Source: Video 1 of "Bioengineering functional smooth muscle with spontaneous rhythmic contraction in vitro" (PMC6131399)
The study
The authors culture cells from the intestinal muscle of 7 to 10-day-old C57BL/6 mice, including interstitial cells of Cajal (ICC, regarded as the gut's pacemaker cells), on a feeder layer of mitomycin-treated mouse embryonic fibroblasts (STO cells), and test whether they keep their identity and function.

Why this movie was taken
It is a functional test of MACS+ cells (sorted with magnetic beads for the ICC marker Kit) after 7 days on STO cells. Cells were loaded with the calcium dye Fluo-4 and filmed by fluorescence microscopy at about 4.8-7.7 frames per second. Single panel in grey. The first frame was subtracted from every later frame: lighter than background means more signal than in the first frame, darker means less, mid-grey means no change. Plain grey bands flank the image; the border has tick marks. Playback is about three times real time. No clock or scale bar is visible. The paper notes that overlong dye loading increases floating dead cells.

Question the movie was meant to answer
Does intracellular calcium signal change over time in these cultured cells, and if so where and with what timing?

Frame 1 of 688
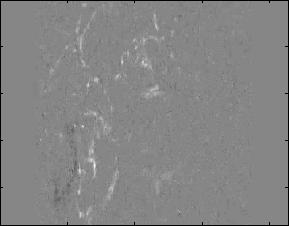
This culture holds Kit-sorted gut cells, enriched for interstitial cells of Cajal (ICC), after a week on growth-arrested STO fibroblasts. In intact gut, ICC release calcium from the endoplasmic reticulum through IP3 receptors; this opens Ano1 chloride channels and depolarizes the cell. Gap junctions then carry the slow wave to neighbouring ICC and smooth muscle, where voltage-gated channels admit the calcium that drives contraction. Fluo-4 reports only the calcium step, so the experiment asks whether sorted cells still generate repeated calcium rises, and whether neighbours fire together.

Some cells already differ from the reference: thin, curved and partly linked profiles carry more Fluo-4 signal, as slender cell bodies and processes of an ICC-like network would. Most lie in one half of the culture, while the rest is near baseline, which could mean quiet cells, poor dye loading or few cells. A patch beside the lower bright processes has lost signal, so calcium there may be falling from a higher starting level; a cell shifting position could also leave such a bright-dark pair. Shape alone cannot separate ICC from smooth muscle or feeder cells, and one frame cannot show whether these rises are rhythmic, coordinated or spreading.

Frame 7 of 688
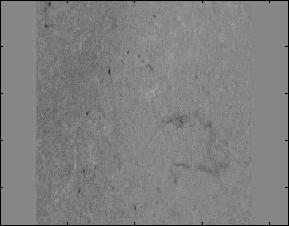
Cells in the previously quiet half of the culture are now losing Fluo-4 signal in sequence. A lower process dims first, an inner arc follows about two frames later, and the loss spreads into elongated, branching areas that look like cell bodies and processes. The reference probably caught them high in calcium, and they may now be recovering as SERCA pumps refill the endoplasmic reticulum and plasma membrane pumps and exchangers export calcium. The ordered start suggests linked timing, but one decline cannot show coupling or rhythm.

The opening network's signal vanishes within two frames, leaving a nearly featureless field, and the far network's loss begins right after it. These cells may simply have dropped together just as the recording began, leaving the reference near their low. A drop this quick is unusual for calcium clearance, which is normally slower than release, so I would not yet treat it as ordinary recovery. One central patch brightens faintly again. The diffuse dimming across the other half spans the spaces between cells, so it probably reflects illumination, bleaching or focus more than calcium. Small dark spots in that half remain ambiguous.

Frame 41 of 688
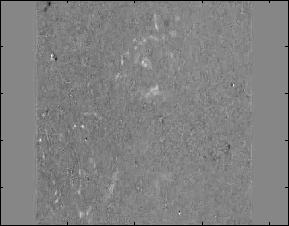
Separate groups of cells are now changing calcium at different times, and each changes faster downward than upward. In the far network, Fluo-4 loss reaches its inner cells within about four frames, arrives at the outer edge some eight frames later, then fades over more than twenty frames until these cells are almost back at reference. Since that level was probably already high, they have dipped and risen again; ER release through IP3 receptors alternating with SERCA uptake could do this, although the quick phase would normally be release.

As that loss peaks, curved, linked processes in the opposite half gain signal, stay raised, then dim; the long curved process above them falls about eight frames earlier. A central-upper group rises later and is still elevated as they fall. Neighbours within each group change nearly together, which suggests gap-junction coupling or a shared trigger, while the lag between groups argues against whole-culture synchrony. The inner-to-outer delay in the far network is what a travelling signal would leave, but one cycle cannot establish rhythm.

The diffuse dimming I noted earlier has largely evened out, so bleaching is an unlikely cause.

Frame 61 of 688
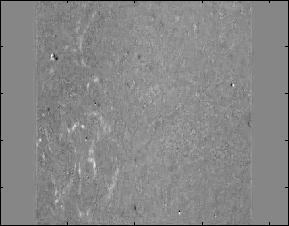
The curved, linked processes are now raising Fluo-4 signal a second time. Their lower parts, still partly lit at the start, fall almost to reference and then regain signal in the same places, as does a small pair of bright spots joined by an arc. Recovery followed by another rise in the same cells is what an ER release-and-refill cycle would produce, and it is the first sign of repetition, though two rises cannot establish a regular rhythm.

The rise is gradual, taking roughly 15–20 frames, and staggered: the long curved process and inner branches brighten first, and the lowest processes join last. That could be activation passing between coupled cells, or neighbours with slightly different delays. The central-upper group stays raised throughout this build-up. Its small central patch then drops out first and the rest follows about three frames later, so this group and the curved processes overlap but are out of phase. Falls are again quicker than rises, in different cells and at different times, so the asymmetry probably belongs to the cells and not to video compression. The far network shows no clear new event. Brief brightening of the whole field, gaps included, is probably illumination or focus.

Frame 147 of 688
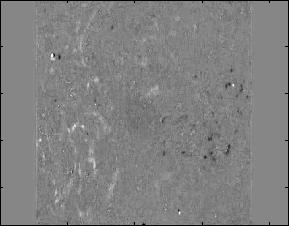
The culture is now cycling, with the same cells repeatedly losing and regaining Fluo-4 signal. The curved, linked processes fall and recover twice, about 40–45 frames apart, while the far network falls about every 60 frames and the central-upper cells also repeat in place. Repeats this faithful to cell outlines fit ER release and SERCA refilling far better than bleaching or focus drift.

Members of each group stay together, as gap-junction coupling would allow, but the groups keep no fixed phase: the far network's first loss comes while the curved processes are high, its second as they fall. Separate pacemaker clusters with different periods explain this, though cell identity remains unproven.

Every group falls within a few frames and returns over about twenty, spending most of the cycle high. A usual calcium transient is the reverse, a quick release and slow clearance. Either these cells hold calcium up and dump it briefly, or the stated light-dark scale is inverted and each darkening is a firing. The dark body drifting from the lower edge toward the centre is probably an out-of-focus floating dead cell; a dye-filled cell should add light, which also leaves the scale in doubt.

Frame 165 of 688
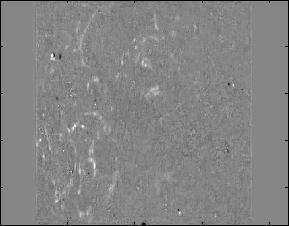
Fluo-4 signal is now high in all three groups at once. The far network regains its signal: dark spots fade back to the reference level, which was probably already its high. Its inner and upper cells finish before the lower outer cluster, so the recovery is staggered within the group. As it proceeds, the central-upper cells brighten, first as faint patches, then as a clear arc with a slender process above it. The curved processes, already raised, stay high and strengthen slightly, and a thin straight process near them lights up along its length.

Pacemaker clusters with different periods would sometimes coincide like this; a trigger passing between them is possible, but no front crosses the gaps. On the stated scale, the sustained elevation means ER release and calcium entry are offsetting SERCA uptake and export. Because the cells spend most of each cycle at this level and leave it only briefly, it could equally be their resting state, if the scale is inverted.

The small bright-dark pair in the far network persists while its neighbours recover, so it is probably a displaced particle or cell rather than calcium signalling.

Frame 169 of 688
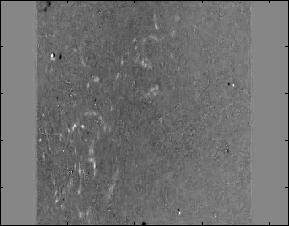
The active cells mostly stay at their high level, while the sudden darkening around them is probably not a calcium event. The curved, linked processes and the central-upper arc, with its slender process, keep their Fluo-4 signal above their surroundings. The darkening takes in the gaps between cells across that half and the centre, and is weaker over the far network. It deepens within about three frames. Cells would not change calcium as one smooth sheet, so uneven illumination or a focus change is likelier.

The long curved process in the upper part of that half does change: it loses nearly all its contrast against its surroundings while its neighbours keep theirs, so it has probably left the high state ahead of them, as it did in earlier cycles. A small cluster at the upper corner darkens at almost the same moment. The same spots have darkened in place several times before, often with the long process, so they are probably cells taking part in the rhythm and not floating debris. The far network stays near reference, with no new event.

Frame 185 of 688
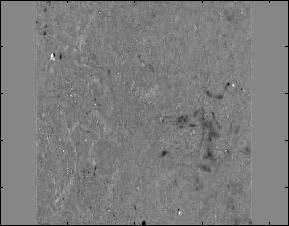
The shared high is ending, and the cells lose Fluo-4 signal in sequence. The long curved process was already down; the small central patch and most of the curved, linked processes drop out next, and the central-upper arc follows a few frames later. The darkening around them is lifting meanwhile, which should have made them brighter, so their loss is probably real. Faint long streaks in that half mark the curved processes starting to return.

The far network then falls again, about four frames after the curved processes. Its lower process dims first, the inner arc two to three frames later, and the loss deepens there before reaching the curved process above, a separate cell nearer the centre and weak spots at the outer edge. The first two declines ran in much the same order, so it may be a repeatable feature of the network. A signal passing along coupled cells could set that order, but so could cells with different delays. The quick drop and slower return persist, so this ordered darkening could be a spreading release if the scale is inverted. The groups' near-successive falls could reflect a shared trigger or chance overlap of independent periods.

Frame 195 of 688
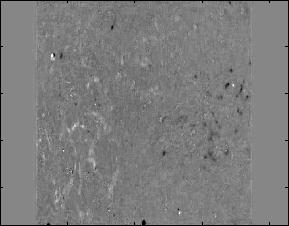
The far network's calcium cycle passes from its inner cells to its outer ones. As the inner arc and curved process above it climb back toward the reference Fluo-4 level, scattered spots along the outer edge darken for the first time in this cycle. If dark is rest, the inner cells are firing again while the outer ones have only just cleared their calcium. Inner cells now lead both the fall and the return, so a consistent delay between cells, as coupling could produce, fits better than different transient durations alone. The lower cluster and the separate cell nearer the centre lag, still partly dark.

The curved, linked processes meanwhile start another rise. An oblique lower process and the upper arch show first, then the inner branches and parallel strands strengthen. Their brightening continues as the background darkens, so it is probably real calcium release. A central-upper arc and patch also brighten weakly. The groups again rise close together, but no signal visibly crosses between them, so a shared trigger remains unproven.

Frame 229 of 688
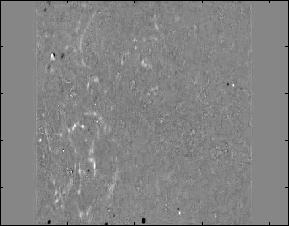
All three cell groups are high in calcium together for a second successive cycle. The far network completes its return to the reference Fluo-4 level, probably its high state: the lower cluster and the separate cell fade back first, and the outer-edge cells, which were last to darken, are among the last to recover. That delay on both the fall and the return again suits coupled activation moving outward, though no continuous front is visible.

The curved, linked processes reach a sustained plateau, and the long curved process above them rises and holds. The central-upper arc, slender process and neighbouring patches brighten quickly, hold, then begin to decline. The small central patch fades first, as in the previous cycle, while the curved processes remain high, so it probably clears calcium sooner than its neighbours.

Two consecutive joint peaks make chance overlap less convincing than I suggested. Weak coupling or a shared trigger could align the groups, but clusters with similar periods could also stay temporarily in step.

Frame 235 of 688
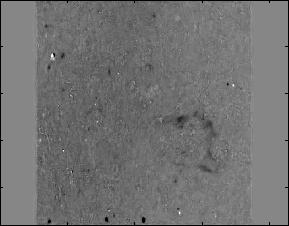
The second shared high collapses as the central-upper cells and the curved, linked processes lose Fluo-4 signal almost together, within about four frames. Two neighbouring spots in the upper arch and a few lower strands outlast the rest briefly, then fade. The drop coincides with another sheet-like darkening that includes cell-free gaps, so its abruptness is uncertain. As that darkening begins to lift the processes stay dim, so much of the loss is probably real. A similar darkening near the previous joint high is still unexplained; contraction shifting focus is possible, but cells do not visibly move.

The far network then starts another decline, again in the lower process. Its darkest part moves toward the outer end, and within about four frames the loss appears in the inner arc and down the outer side. This is where each earlier decline began, so the network seems to have a preferred starting site whose signal reaches the other cells after a short delay. The moving dark segment suggests propagation within or between cells. On the stated scale it would be a wave of clearance; a moving front is more familiar as regenerative release, which is what an inverted scale would show.

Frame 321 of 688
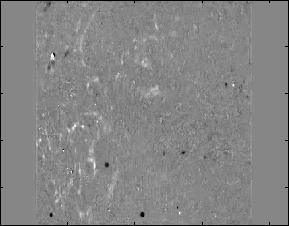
The groups keep oscillating, but they are beginning to slip past one another. The curved, linked processes and central-upper cells lose most of their Fluo-4 signal within a few frames and regain it along the same outlines over about twenty. The long curved process fades seven frames before the curved processes and is visible again when most are near baseline, so its lead, seen in most cycles, holds.

The far network also repeats. Its lower process dims first, then the inner arc and side strand, then scattered dark spots out to the outer edge, which mostly recover while the other groups stay high. This loss now comes 12 frames after the curved processes fall, against 4 frames at each of the last two joint highs. The curved processes took about 53 frames for this cycle and the far network about 62, so similar but unequal clocks explain the drift, and my early view that the groups keep no fixed phase stands. Weak coupling could slow such slipping without preventing it. If each movie frame is one camera frame, these cycles last roughly 7–11 and 8–13 seconds. A small dark floating body crosses one lower process and hides it for part of the cycle.

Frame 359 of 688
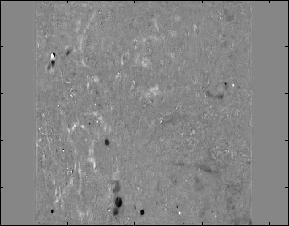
The central and curved-process groups run through another fall and rise, and the order within them is becoming clearer. The long curved process loses its Fluo-4 signal first, a small central patch follows about four frames later, and both go while the curved, linked processes are still high. The rest of both groups then collapse within about six frames, and the patch and the long process are already faintly back as their neighbours reach their low. Because they lead both the fall and the return, they are probably ahead in phase, and the patch does not simply clear calcium sooner as I suggested. A lead shared by several cells suits a weakly coupled network without one fixed pacemaker.

The curved processes recover over roughly 20 frames. Only when they are largely back does the far network, which had finished recovering, start to dim, again in its lower process first, then faintly along the inner arc and at the curved process above. Its lag behind the curved processes has therefore grown again, to about 20 frames, so the two groups are still drifting apart.

Dark bodies drifting steadily in from the lower edge are probably floating dead cells; they cover one lower process, so its calcium cannot be judged.

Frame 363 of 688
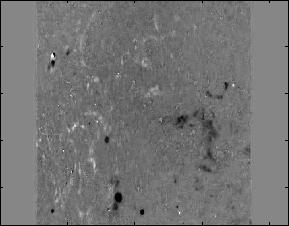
The far network now loses Fluo-4 signal along almost its whole linked length. Its lower process and the curved process above were already dim; the inner arc and the side strand joining it to the lower process now dim together and deepen into discrete dark patches within about four frames. Near-simultaneous loss after a lower-process lead fits gap-junction coupling or fast propagation better than a slow front. The thin inner tail of the lower process fades back toward reference as its outer part stays dark, as in an earlier cycle.

If dark is rest, this drop takes under about a second, fast for SERCA and export pumps, and much faster than the return. That shape is what calcium release would give if the scale were inverted. A small contraction or focus change could also contribute.

The curved, linked processes and the central patch stay high. The tissue-wide darkening around them returns, strongest over the centre, but the curved processes are now recently refilled, whereas the two earlier episodes came just before or during their fall. It therefore has no fixed place in their cycle, so illumination or focus is likelier than a calcium event.

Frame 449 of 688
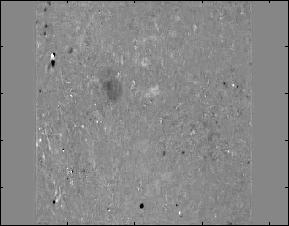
The curved, linked processes complete one full cycle and most of another, while the far network keeps slipping against them. They empty, refill gradually, then empty again about 54 frames later, or 7–11 seconds if movie frames equal camera frames. This regularity suits a clock-like cycle of ER release and SERCA refilling better than random firing.

The central-upper cells still lead, losing most of their Fluo-4 signal 13–15 frames before the curved processes, and their patches are back now that those processes are low. The long curved process leads the fall by about five frames both times, and leads the rise as well. In the far network the lower process begins to dim some 14 frames before the rest; the inner cells follow sharply, then the outer ones. Its cycle has lengthened to about 64 frames, so its fall now comes about 35 frames after one fall of the curved processes and about 19 before the next. Two compact cells beside the lower process darken late and are the last to recover.

The drifting bodies blur and uncover the lower process of the curved group, which rises and falls with its neighbours. No sheet-like darkening appears in this stretch, further weakening any link to the cycle.

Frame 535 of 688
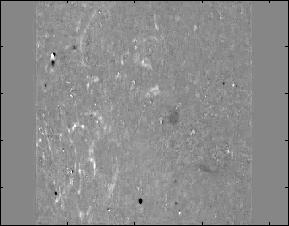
The culture runs another full calcium cycle and starts the next without obvious run-down: the curved, linked processes fall again about 51 frames after their previous fall, slightly sooner than last time. The central-upper cells and then the long curved process lose most of their Fluo-4 signal while the arch of the curved processes is still bright. They are returning as those processes refill, so the order within these groups holds.

The far network drops sharply along its linked cells and largely recovers, with its lower outer part last. It is now dimming again, first in the lower process, while the other groups are high. That repeated starting site suggests earlier-firing cells. The network's fall now precedes that of the curved processes by about 9 frames, against 19 before, so the drift between the groups continues. Weak coupling would tolerate such slippage better than one rigid pacemaker. The two compact cells that darkened beside the lower process last time stay at reference through this cycle, so they may skip cycles that their neighbours complete.

The round body crossing the far network toward the centre keeps its shape and drifts steadily, as a floating dead cell would, so its dark patch is not calcium clearance.

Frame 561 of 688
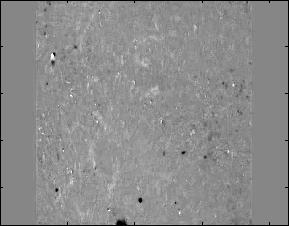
The cells repeat the cycle in their usual order. The central-upper patches lose their Fluo-4 signal first, while the curved, linked processes are still bright; the long curved process and then those processes empty, over roughly nine frames. The central patch is back as they bottom out, and they are now just beginning to refill. The long curved process still outlasts the central-upper cells, as in recent cycles, though it now leads the curved processes by only a frame or so. Variable delays between weakly coupled cells would allow that.

In the far network, the lower process had dimmed first; the inner arc and side strand then drop almost together within about five frames, and outer-edge cells darken as the inner arc recovers. This fall comes about 7 frames before that of the curved processes, close to last time, so the drift between the groups has slowed. The fall is again faster than the return. Three compact spots darken in the places where they darkened in earlier cycles: two recover and one is still dark. Two of them stayed quiet in the previous cycle, so they are probably small cells that follow some network cycles and skip others, not settled debris.

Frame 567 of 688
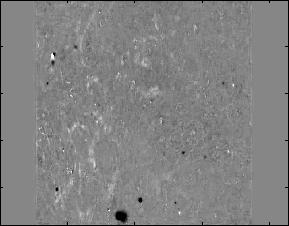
The curved, linked processes are regaining Fluo-4 signal, bringing all three groups toward another shared high. An inner branch was already faintly lit; the arch joins it within two frames and both strengthen over the next four, about a second if movie frames equal camera frames. The long curved process is well ahead, half recovered about nine frames before them, so its lead on the return persists. Central-upper patches, which recovered earlier, hold nearly steady, so release and uptake are probably balanced there. In the far network, the outer-edge cells fade back to reference among the last as the curved processes climb, and one compact cell beside the lower process is still dark.

A sheet-like darkening deepens within about four frames, then begins to lift, this time during the rise. It has now come before, during and well after a fall of these cells, so illumination or focus is likelier than contraction driven by the cycle. The processes brighten against it, so their Fluo-4 gain is probably real. The large dark body entering from the lower edge is probably a floating dead cell.

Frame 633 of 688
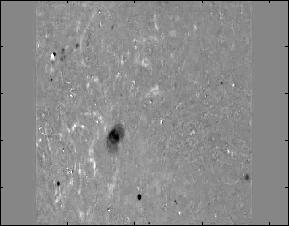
The cells complete roughly one more calcium cycle and return to a shared high, so their clock still keeps time late in the recording, about 55 frames for the curved, linked processes and for the far network alike. The small central patch again leads, losing its Fluo-4 signal while the curved processes are at their brightest. Most central-upper cells empty next, then the long curved process, then the arch. By the time the arch is low, the central patch is faintly back; the long process returns about eight frames before the arch.

The far network drops from its lower process to the inner arc and side strand while the arch is still lit, and its outer-edge cells follow as the arch empties. Its inner cells recover while outer-edge spots stay dark, and it returns to reference as the other groups rise. The inner arc again falls about 7 frames before the arch, as in the cycle before, so the two groups now hold a steady offset after their long drift. That suits weakly coupled oscillators that have become entrained, though equal periods alone could look the same.

Two of the compact cells skip this drop, while the third darkens with the network again. Two dark bodies, probably floating dead cells, temporarily hide a lower process.

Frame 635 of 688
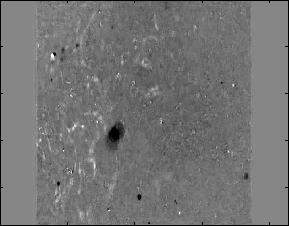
The active cells hold their Fluo-4 signal through another sheet-like darkening, which is probably not a calcium event. Within two frames the whole culture drops below reference, including the gaps between cells. The curved, linked processes, the long curved process and the central-upper patches stay visible along the same outlines, so their signal above their surroundings has not visibly changed. The far network shows no distinct cell-shaped loss, so there is no sign that its next decline has begun.

The dimming episodes began near frames 168, 231, 362, 563 and now 635, close to multiples of about 66 frames, while the curved processes have averaged about 50 frames per cycle and the far network about 59. If that spacing is real, the source is probably separate from the cells' rhythm, such as illumination or focus, which weakens my suggestion of contraction. Some expected repeats did not appear, so this remains tentative.

The large dark body near the centre keeps drifting, as a floating dead cell would.

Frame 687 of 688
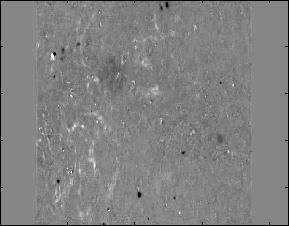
The culture completes a last calcium cycle and ends near another shared high. The central patch again loses its Fluo-4 signal first, while the curved, linked processes are bright, and the central-upper cells follow. The far network drops next, from its lower process to its inner arc and side strand, then the long curved process and the curved processes fall, together with the outer edge. The central patch returns before the arch, and the far network recovers with its lower outer cluster late. The offset between the far network and the curved processes matches the last few cycles, as coupled or equally paced groups would show.

Two compact cells beside the lower process darken during this drop, one shortly after the other; one fades with the recovery and the other stays dark. They skipped the previous cycle and fired in the one before, so they are probably small cells responding to only some network cycles.

The movie therefore shows sustained, localized oscillations with staggered timing. Because every group changes quickly in the dark direction and slowly back, it leaves open which direction is calcium release. It does not identify the cells as ICC or show whether gap junctions or Ano1 set the rhythm; blocking each would test that.

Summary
This culture of Kit-sorted gut muscle cells contains groups whose Fluo-4 signal repeatedly falls and recovers in place. In gut ICC, ER release through IP3 receptors, pump-driven clearance and gap junctions support calcium cycles; this movie shows only the dye signal. The opening frame shows the curved, linked processes high; they drop within two frames, so grey is near their low but near the far network's high. The curved processes then fall 13 more times and the far network 12 times by frame 687, roughly 1.5–2.5 minutes, without obvious run-down. The curved processes speed from about 39 frames per cycle at first to 51–58 after frame 173; the far network takes 52–65. If movie frames equal camera frames, the averages of 51 and 59 frames are about 7–11 and 8–12 seconds. The groups fall almost together near frames 124, 173 and 230, slip steadily apart to about frame 445, then hold a steady offset, the far network leading by 7–9 frames.

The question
Yes: Fluo-4 signal changes repeatedly along cell bodies and processes. Where is clear. Frame 165 shows the curved and central-upper cells high; by frame 235 they are low while the far network is falling; frames 535 and 687 show the same outlines high again. Timing is clear in frames and approximate in seconds, because there is no clock and processing may have skipped camera frames. Which direction means more calcium is less secure. The stated scale is lighter for more, yet every group darkens in about 3–8 frames and recovers in about 17–25, the mirror image of a usual release and clearance, and floating bodies, expected to add light if dye-filled, are dark. If the scale is inverted, each darkening is a firing, and the rhythm and order are unchanged. Neither cell identity nor the coupling mechanism is shown.

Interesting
The far network starts every one of its 12 declines in the same lower process; the inner arc follows after 1–14 frames and the outer edge after 8–21. I am fairly sure of this order. It could be a preferred pacemaker site with conduction through coupled cells, or fixed differences in delay. Ablating that process, or blocking gap junctions, while tracing each cell would separate these.

The groups drift through almost a full cycle and then lock. Models of weakly coupled ICC networks show entrainment, phase slips and frequency steps when coupling is reduced (PMC4740389), but two independent clocks that happen to converge could look the same. Confidence in coupling is low to moderate. Cutting between groups, then measuring drift, would test it. Within this pattern the small central patch trails the curved processes early and leads them from about frame 332, so it is not a fixed pacemaker, while the long curved process falls with or before them throughout. Two compact cells beside the far network's lower process skip some of its cycles, as a weakly driven follower might.

The fast fall and slow return are certain; their meaning is not. Adding a calcium ionophore at the end, or showing the unsubtracted recording, would settle the direction of the scale. SERCA inhibition should then slow whichever phase is clearance. Sheet-like darkenings near frames 168, 231, 362, 563 and 635 follow neither group's cycle and are probably illumination or focus.

